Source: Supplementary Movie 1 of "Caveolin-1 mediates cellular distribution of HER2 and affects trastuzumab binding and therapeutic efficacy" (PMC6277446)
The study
Trastuzumab is a therapeutic antibody that binds the extracellular part of HER2, a cell-surface receptor. The authors ask how caveolin-1, a protein of cholesterol-rich membrane domains called caveolae, relates to where HER2 and bound trastuzumab are found in cancer cells. They use knockdown and the cholesterol-lowering drug lovastatin, in cultured cells, mouse tumours and human tissue.

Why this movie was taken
It is the untreated control for a companion movie of lovastatin-treated cells. Living human BT474 breast cancer cells were incubated for 1.5 h with trastuzumab coupled to the dye indocyanine green (ICG), then filmed for about 2 h. Green is presumably the trastuzumab-ICG signal; the colour is not explained. The first frame also has a grey image of the cells; the last shows green on black. The printed clock runs from 0:00:00 to 2:04:39 (h:min:s). Scale bar 30 µm. The frame interval is not stated.

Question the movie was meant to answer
Where is the labelled trastuzumab in untreated cells, and does its distribution change over about two hours?

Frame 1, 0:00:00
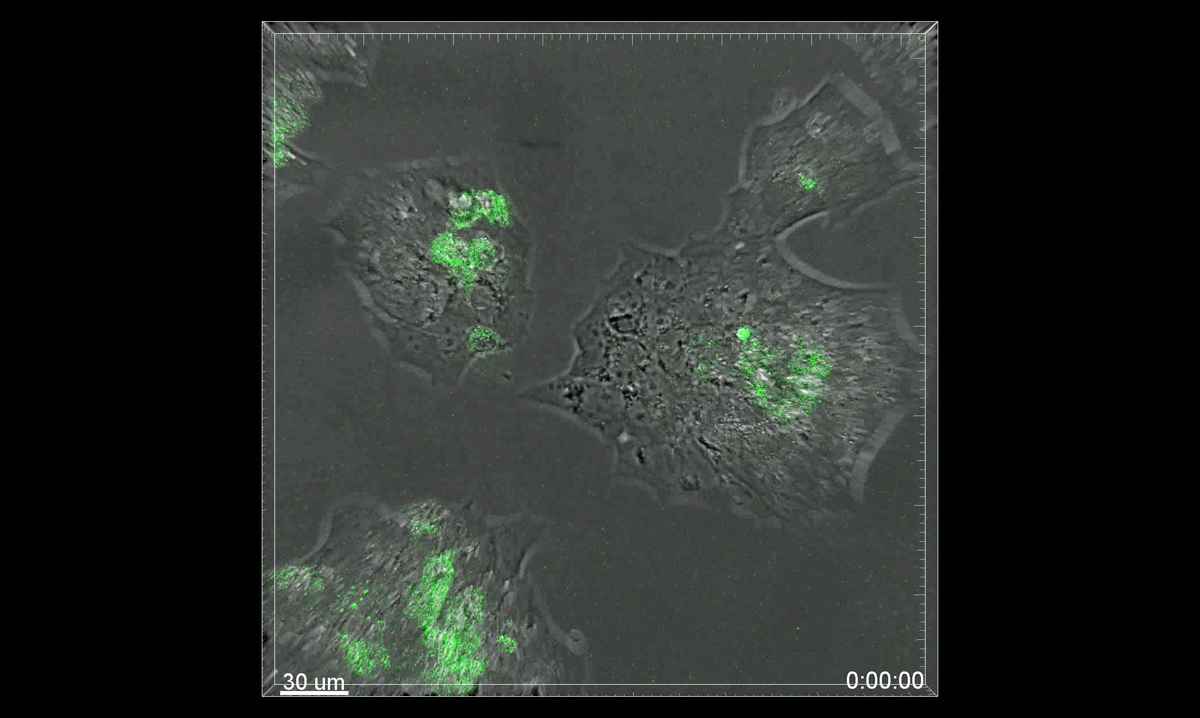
BT474 cells carry many copies of HER2, a receptor tyrosine kinase with no known ligand that drives growth by pairing with other HER family receptors. Trastuzumab binds its extracellular part, so the antibody's whereabouts report the receptor it holds. How much of this complex is taken up is disputed: HER2 is often described as resistant to endocytosis or constantly recycled (PMC7097966), yet in SKBR3 cells trastuzumab cut surface HER2 by about 60% within an hour, with little return (PMC6722142). Caveolin-1, which shapes cholesterol-rich caveolae, may influence how long HER2 stays at the membrane. This untreated control shows how bound antibody behaves with cholesterol intact, the baseline for lovastatin.

After 1.5 h of labelling, which is long enough for some uptake to have happened already, the cells are spread and attached, with thin lamellae at their free margins. The larger bodies, up to roughly 170 µm across, are probably islands of several cells whose borders are not resolved. Trastuzumab-ICG is already concentrated in irregular, grainy patches over the thicker interior, while the lamellae carry almost none and much of each island is dim. The lower island holds the most antibody and the upper right one only a small spot, so binding or uptake is uneven.

The patches could be endosomes gathered near nuclei, or antibody on the upper surface of raised cells; without a membrane or endosome marker, this frame cannot separate them.

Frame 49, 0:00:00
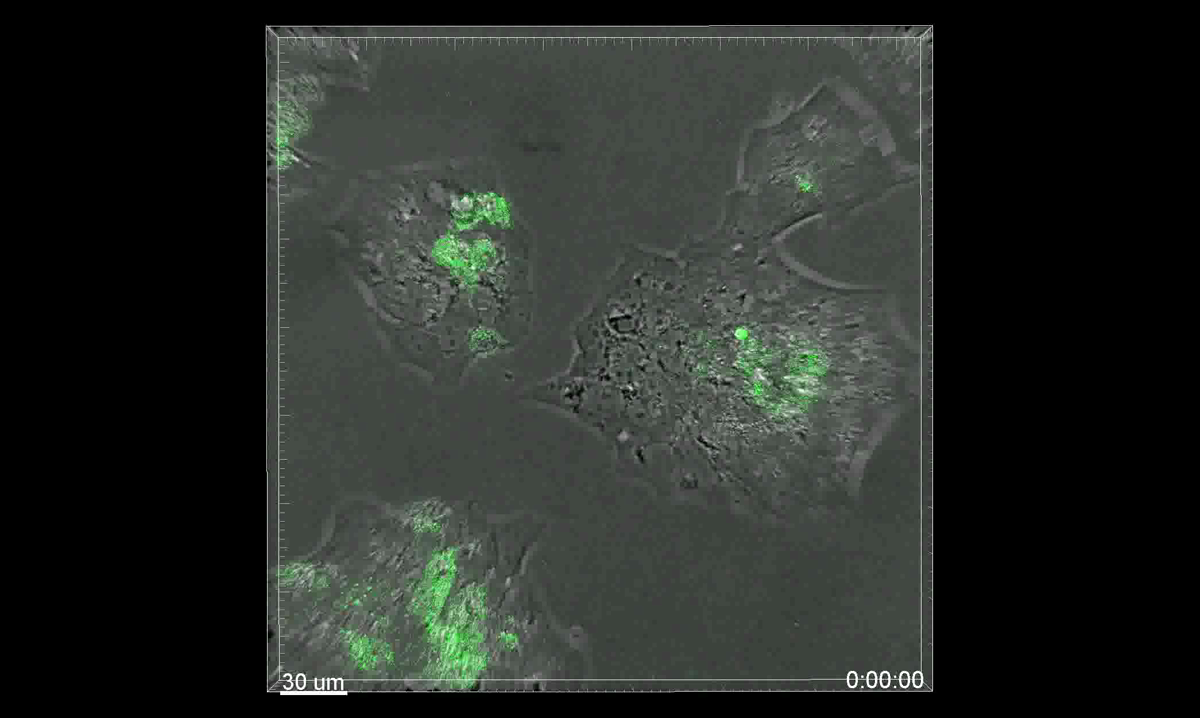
The cells have not been given any time to act here. The clock still reads 0:00:00 and the same recorded moment is being held while the rendered volume begins to tilt, so the slight shift of cells and label together is a change of viewpoint, not migration or trafficking. Trastuzumab-ICG keeps the same patches over the island interiors, and the lamellae stay nearly free of it, so nothing can yet be said about internalisation, recycling or loss of antibody.

The tilt may help with the open question of depth: antibody on the upper membrane should lie as a sheet over the raised cells, whereas endosomal antibody should sit within the cell body. The angle is still too small to tell. In the lower island, a few separate puncta lie beside the broad patches; they could be endosomes or clusters of HER2 on the membrane, and their movement once the clock runs would be informative.

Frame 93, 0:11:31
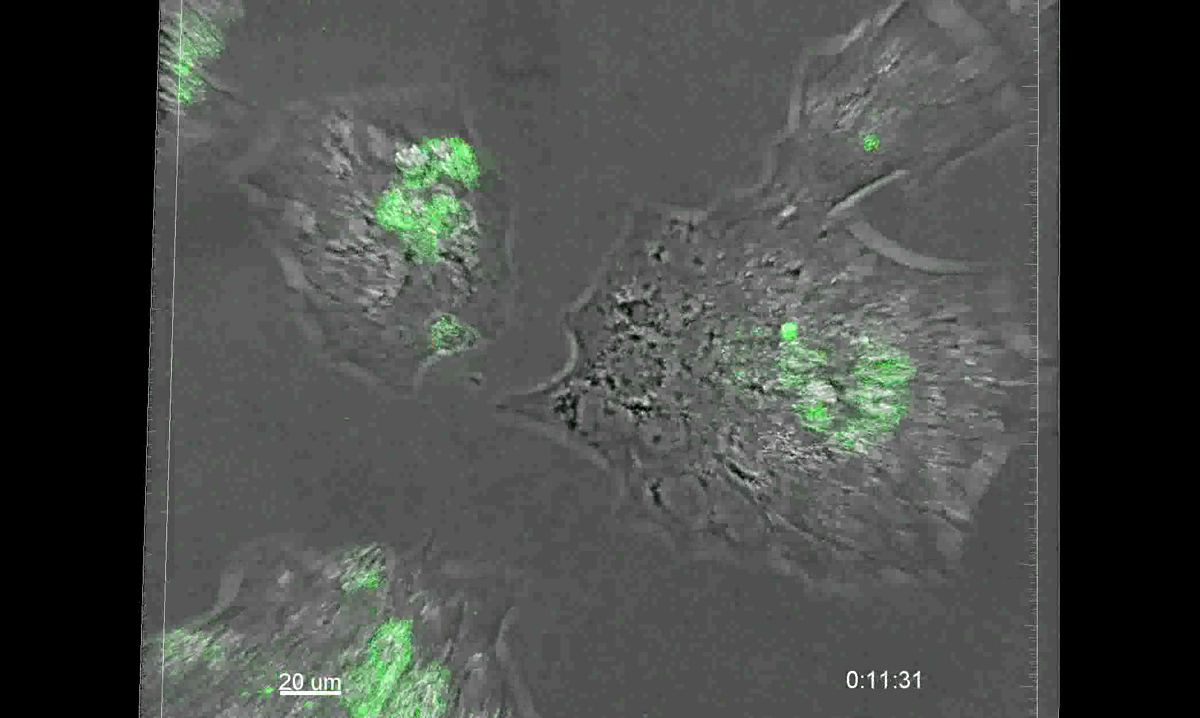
BT474 cells are now being followed through real time, and over these first 11.5 minutes they keep trastuzumab-ICG in the same interior domains. The patches look bigger mainly because the view zooms in; allowing for the scale bar, the right island's patch and the round spot beside it keep their size and spacing. The lamellae still carry little antibody. Some patches look fuller, but the changing magnification and tilt make this weak evidence for accumulation.

Stable patches need not mean idle receptors. Endocytosis and recycling take minutes in other cells, so balanced exchange could leave the overall pattern unchanged, as could HER2 simply held at the membrane. In the right island, antibody lies in lobes around a dimmer centre, roughly 40 µm across altogether. That is large for a rim around one nucleus, so it probably spans several cells or a raised area. The cell margins have changed shape slightly, notably at the gap between the right-hand islands, consistent with active lamellae, though the tilt may contribute.

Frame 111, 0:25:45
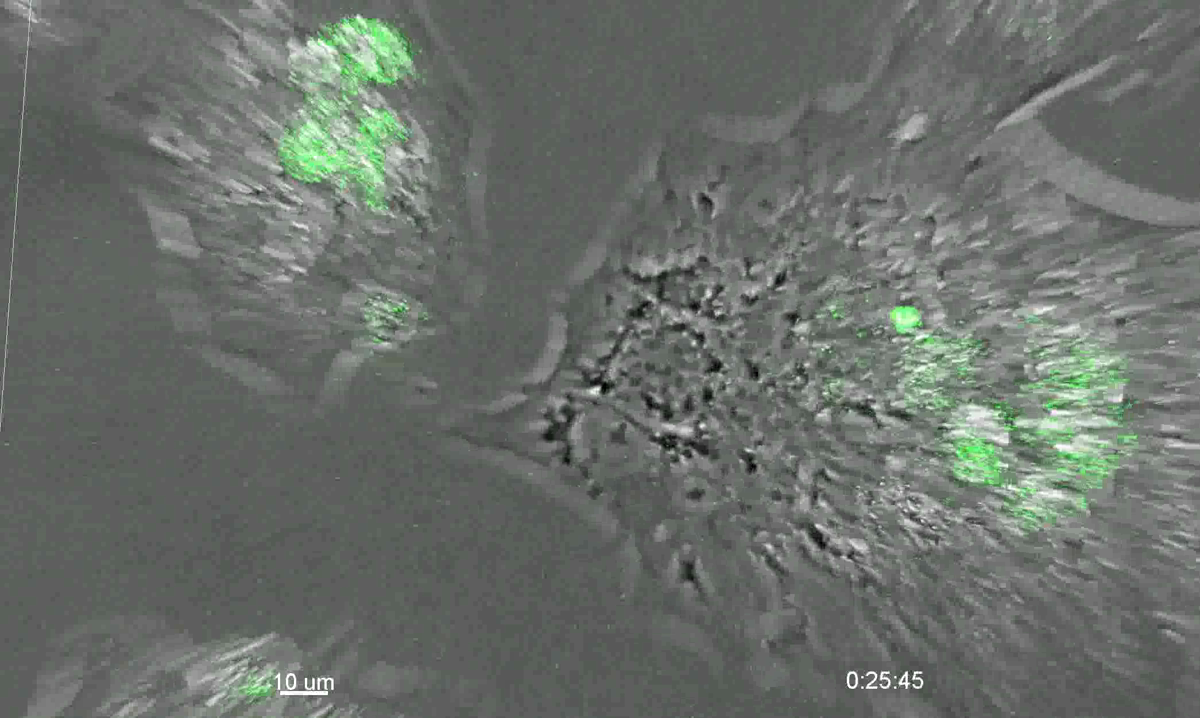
Trastuzumab-ICG, and presumably the HER2 it holds, stays in the same domains through this quarter hour. Once the zoom is discounted, the left island's patch is still about 40 µm long, and the right island keeps its lobes and round spot in the same arrangement. No wave of antibody spreads into the lamellae, so labelled receptor does not visibly redistribute across the islands. That says little about endocytosis, because antibody taken into vesicles within the same lobes would look the same at this resolution. The islands hold position too, with the pointed tip of the right one staying about 95 µm from the spot.

That spot measures roughly 6 µm, too large for an ordinary single endosome. It is more likely clustered vesicles, a membrane bleb or an antibody aggregate. The right island's lobes look sparser and the small spot in the upper right island fainter, which could mean dispersal or bleaching, but the steepening view may thin the signal as well. The radial streaks cross label and cell image alike, so they come from the rendering rather than antibody aligned on fibres, and the tilt still does not separate surface from endosomal antibody.

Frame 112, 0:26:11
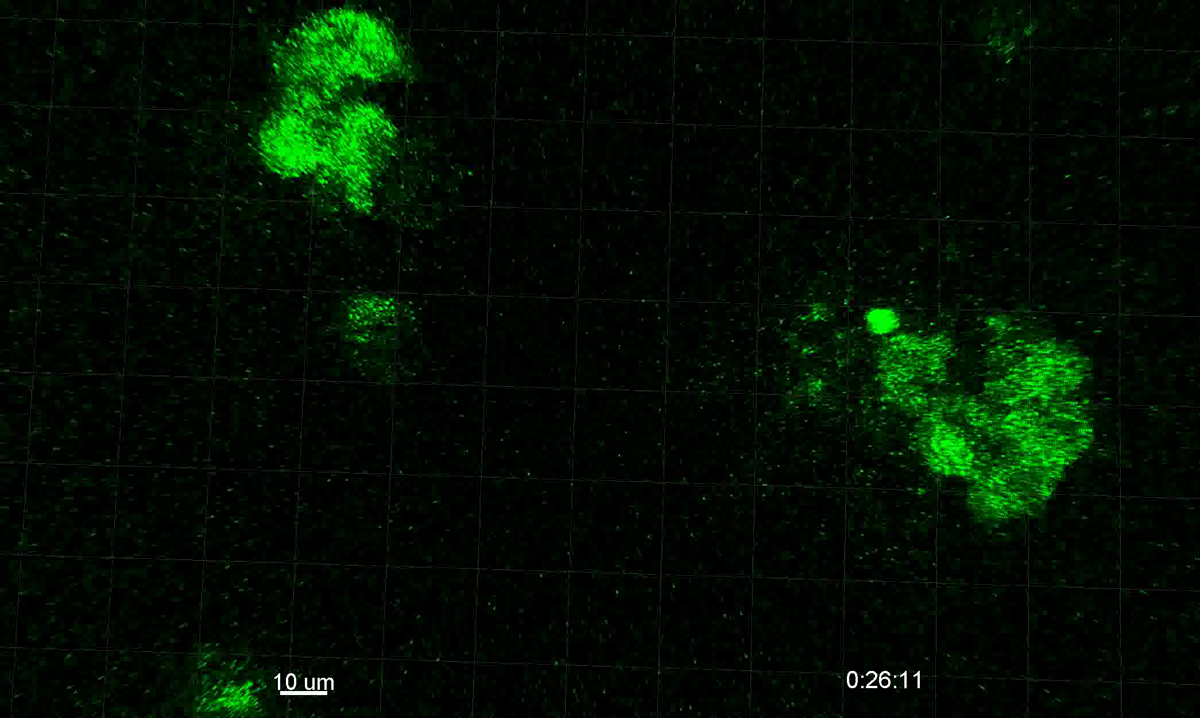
Trastuzumab-ICG has almost certainly not redistributed here: only 26 seconds have passed, and its domains look fuller because the grey cell image, which had been masking part of the label, is gone. The sparser lobes I offered as possible dispersal or bleaching are therefore better explained by that masking.

Seen alone, the right island's antibody forms a nearly continuous domain about 45 µm across, with weaker label joining the lobes and a dim notch between them. The left island holds a similar lobed domain. Many lobes are roughly 10–20 µm across, so each may be a single HER2-rich cell or part of one, with poorly labelled neighbours around them. The lobes are filled rather than outlined, which fits either antibody over a cell's upper membrane or densely packed endosomes; a projection through depth could also fill in a membrane rim. Faint specks also lie where there are no cells, so single specks cannot be counted as vesicles.

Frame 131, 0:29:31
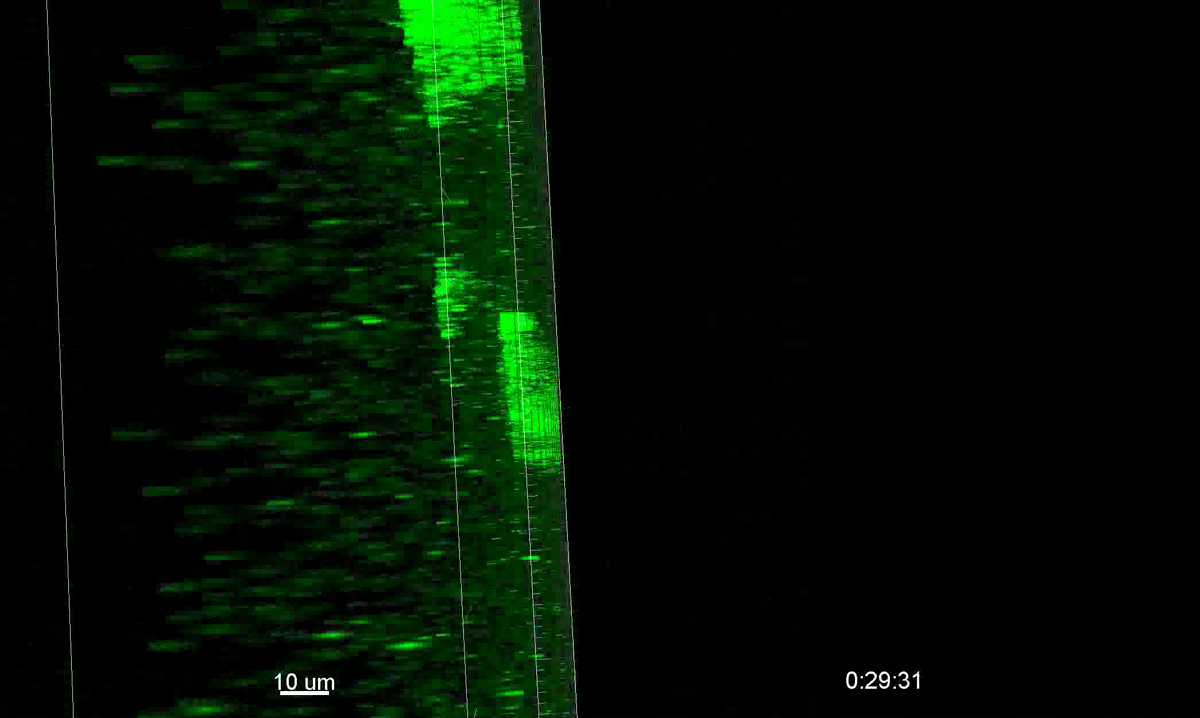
Trastuzumab-ICG stays in the same cell domains over these three minutes. The patches narrow and brighten because the volume turns almost edge-on and their label overlaps along the line of sight, so HER2 need not have clustered or taken up more antibody.

From the side, the right island's domain is a band roughly 10–13 µm thick beside about 30 µm of length. Antibody spread through the cell bodies, as endosomes or lateral membranes would give, could produce this. However, the round spot and background specks are also drawn out along the depth axis, and some island width remains in view. A sheet on the upper membrane could therefore look this thick, and the tilt has not settled the surface-versus-endosome question as I had hoped.

During the turn, the small grainy patch below the left island proved to lie at one side of a faint, rounded area about 15–20 µm across. It is probably one weakly labelled cell with its antibody unevenly distributed, supporting cell-to-cell differences in HER2 or antibody access.

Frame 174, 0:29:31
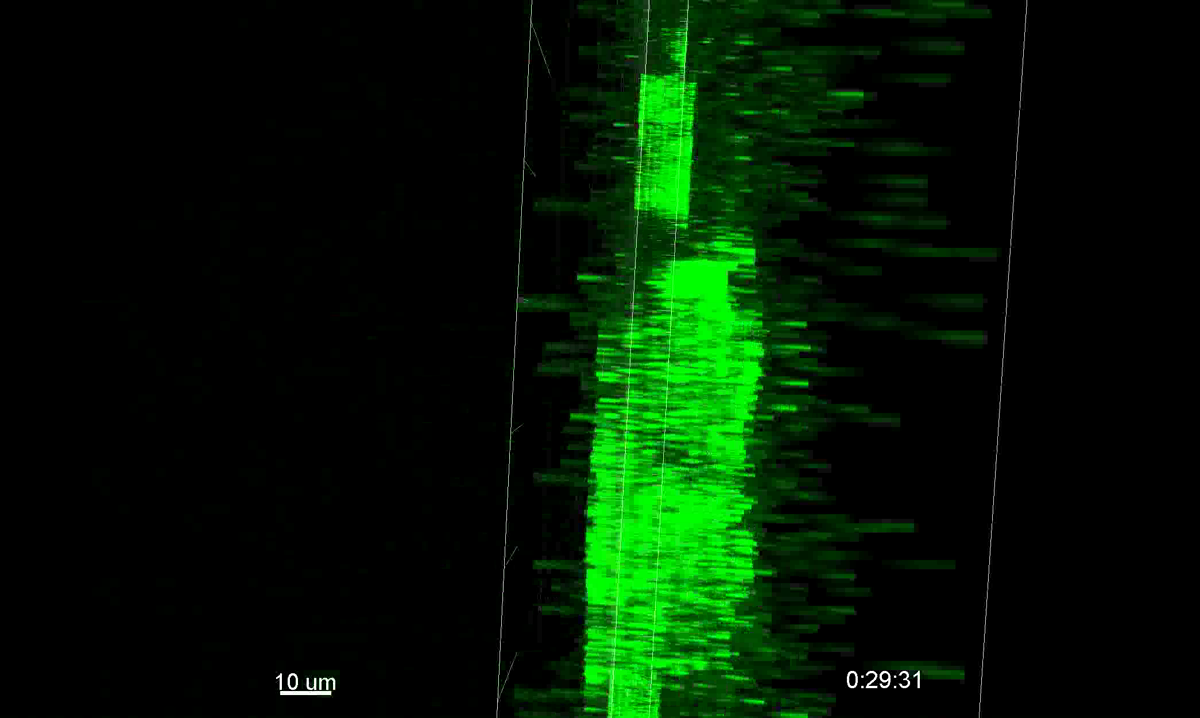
No biological time passes for the BT474 cells: the clock holds at 0:29:31 while the volume turns past its edge and is seen from the opposite side. Trastuzumab-ICG keeps the same lobed domains in mirror image, so the islands' apparent growth and thinning are not uptake or loss.

From this side, the right island's antibody still forms filled lobes around dimmer gaps, flanked by a few weaker patches. These may be neighbouring cells with less HER2 or poorer antibody access. The weakly labelled rounded cell, about 17 µm across, again carries antibody unevenly.

The round spot stays compact and uniform, unlike the grainy lobes, which favours an aggregate, bleb or shed debris over clustered vesicles. Edge-on, it stretches to about 12 µm, much like the left island's 11 µm band. Much of that thickness could therefore be depth blur, leaving surface and endosomal antibody unresolved.

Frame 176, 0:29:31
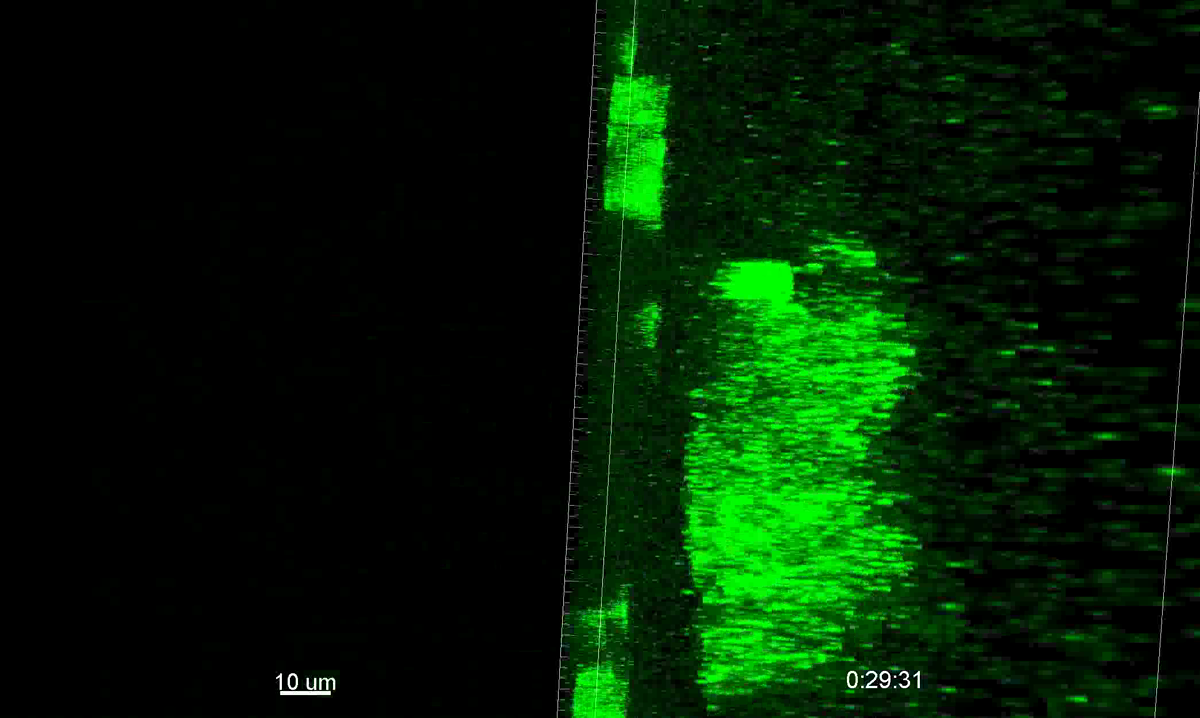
The BT474 cells have had no biological time to act: the clock still holds at 0:29:31, and the trastuzumab-ICG domain widens only because the rendered volume turns away from edge-on. Its large apparent size partly reflects nearness to the viewer, not uptake. Weak patches emerging from behind it are probably poorly labelled cells or parts of cells that were hidden, consistent with uneven HER2 levels or antibody access.

The domain stays grainy, filled and notched, with no clear cell outlines. The more distant band is flat-sided and about 10 µm thick along its whole length, whereas cells and islands usually thin toward their margins. Its thickness is therefore probably set by the imaged stack and depth blur, so my earlier suggestion that such a band might reflect antibody through the cell bodies loses weight. Surface and endosomal HER2 remain unresolved; the compact bright spot still looks unlike the grainy lobes, without revealing what it is.

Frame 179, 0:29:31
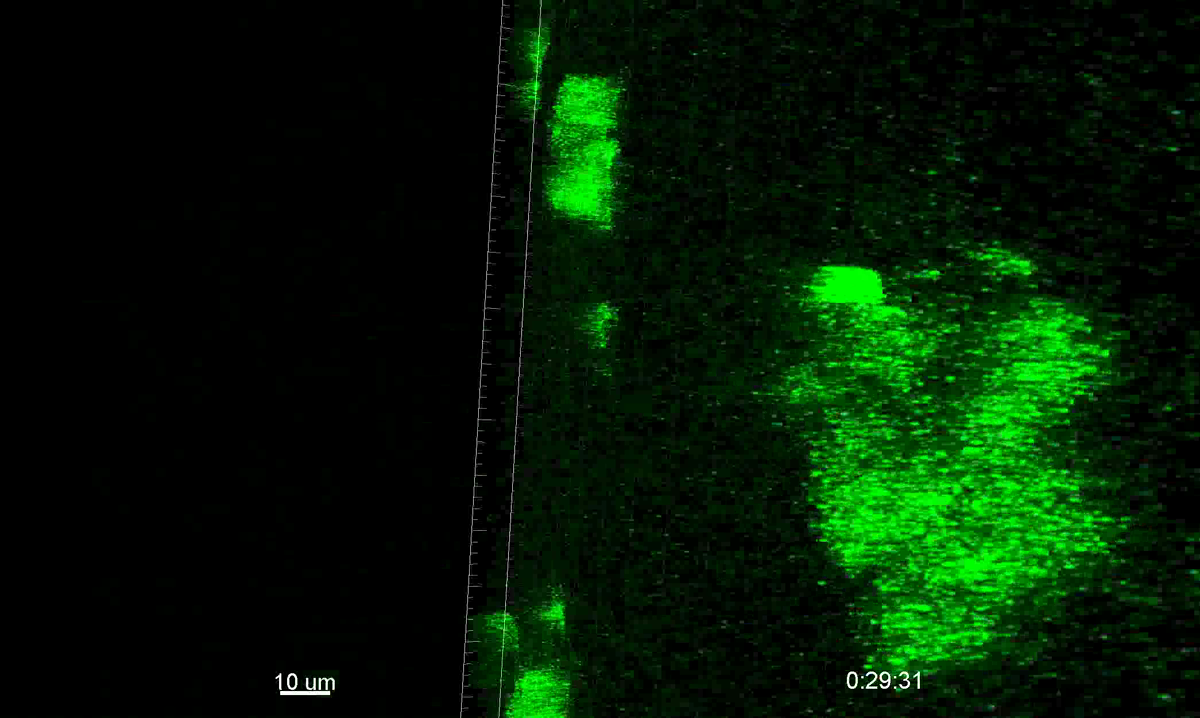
The BT474 cells still have no biological time to act: the clock holds at 0:29:31, and the trastuzumab-ICG domain seems to loosen and split only because the volume is turning back toward face-on. Lobes that overlapped along the line of sight now separate around a dim wedge, with a faint patch at the domain's edge. The wedge is probably a poorly labelled cell or part of one, or a space between cells. It looks dim at this oblique angle, so little antibody seems to lie above or below it, which again points to uneven HER2 levels or antibody access.

The grains that were long streaks near edge-on shorten to specks, as those in the cell-free background do. Much of the graininess is therefore probably noise drawn out along depth, so my earlier reading of grainy, filled lobes as possibly packed endosomes loses weight. Antibody on the membrane and inside the cell remain unresolved.

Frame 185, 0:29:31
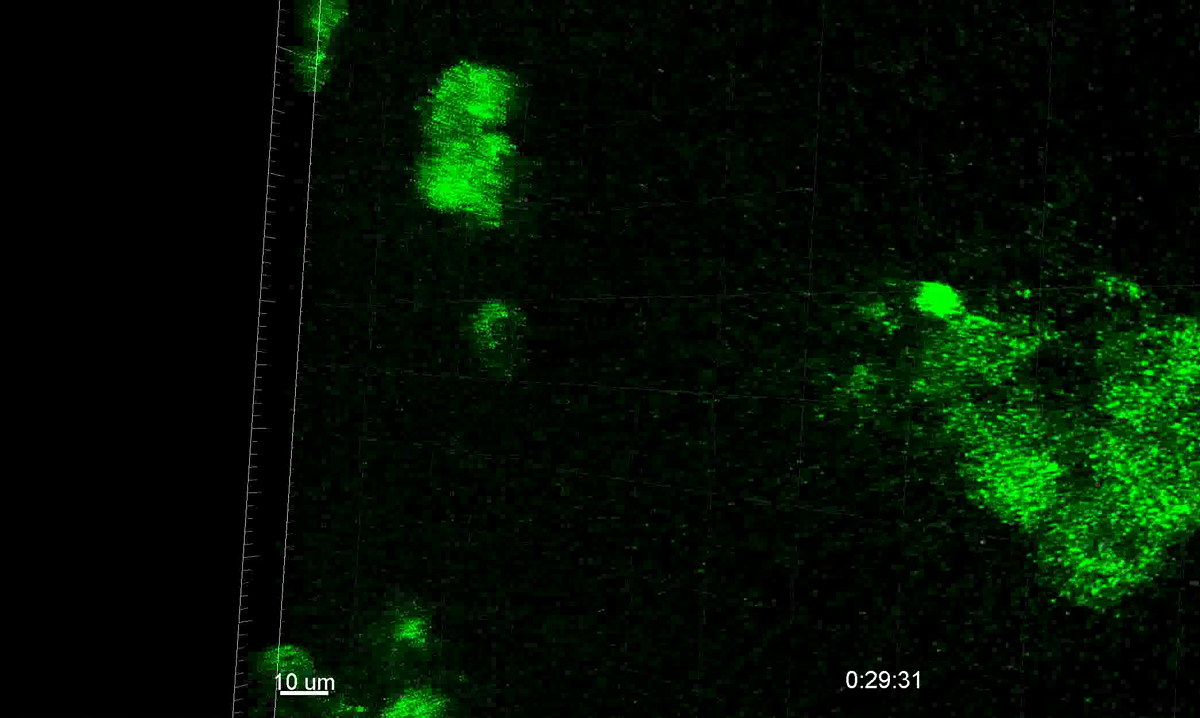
The BT474 cells are still held at one biological moment: the clock stays at 0:29:31, and the trastuzumab-ICG domain spreads into separate lobes because the volume keeps turning toward face-on. Its apparent shift and dimming are therefore not cell migration, antibody loss or receptor trafficking.

With less overlap along depth, the weakly labelled rounded cell shows antibody mostly in a cap at one end and a faint curved edge around a dimmer middle. This could be HER2 along the membrane, or vesicles around an unlabelled nucleus; the signal is too weak to choose. In the large domain, dim gaps separate lobes about the size of single cells, supporting a group of unevenly labelled cells, though most lobes still look filled rather than rimmed.

The compact spot shortens from a block to a nearly round body, confirming that much of its side-on length was depth blur. Its uniform brightness still favours an aggregate, bleb or debris.

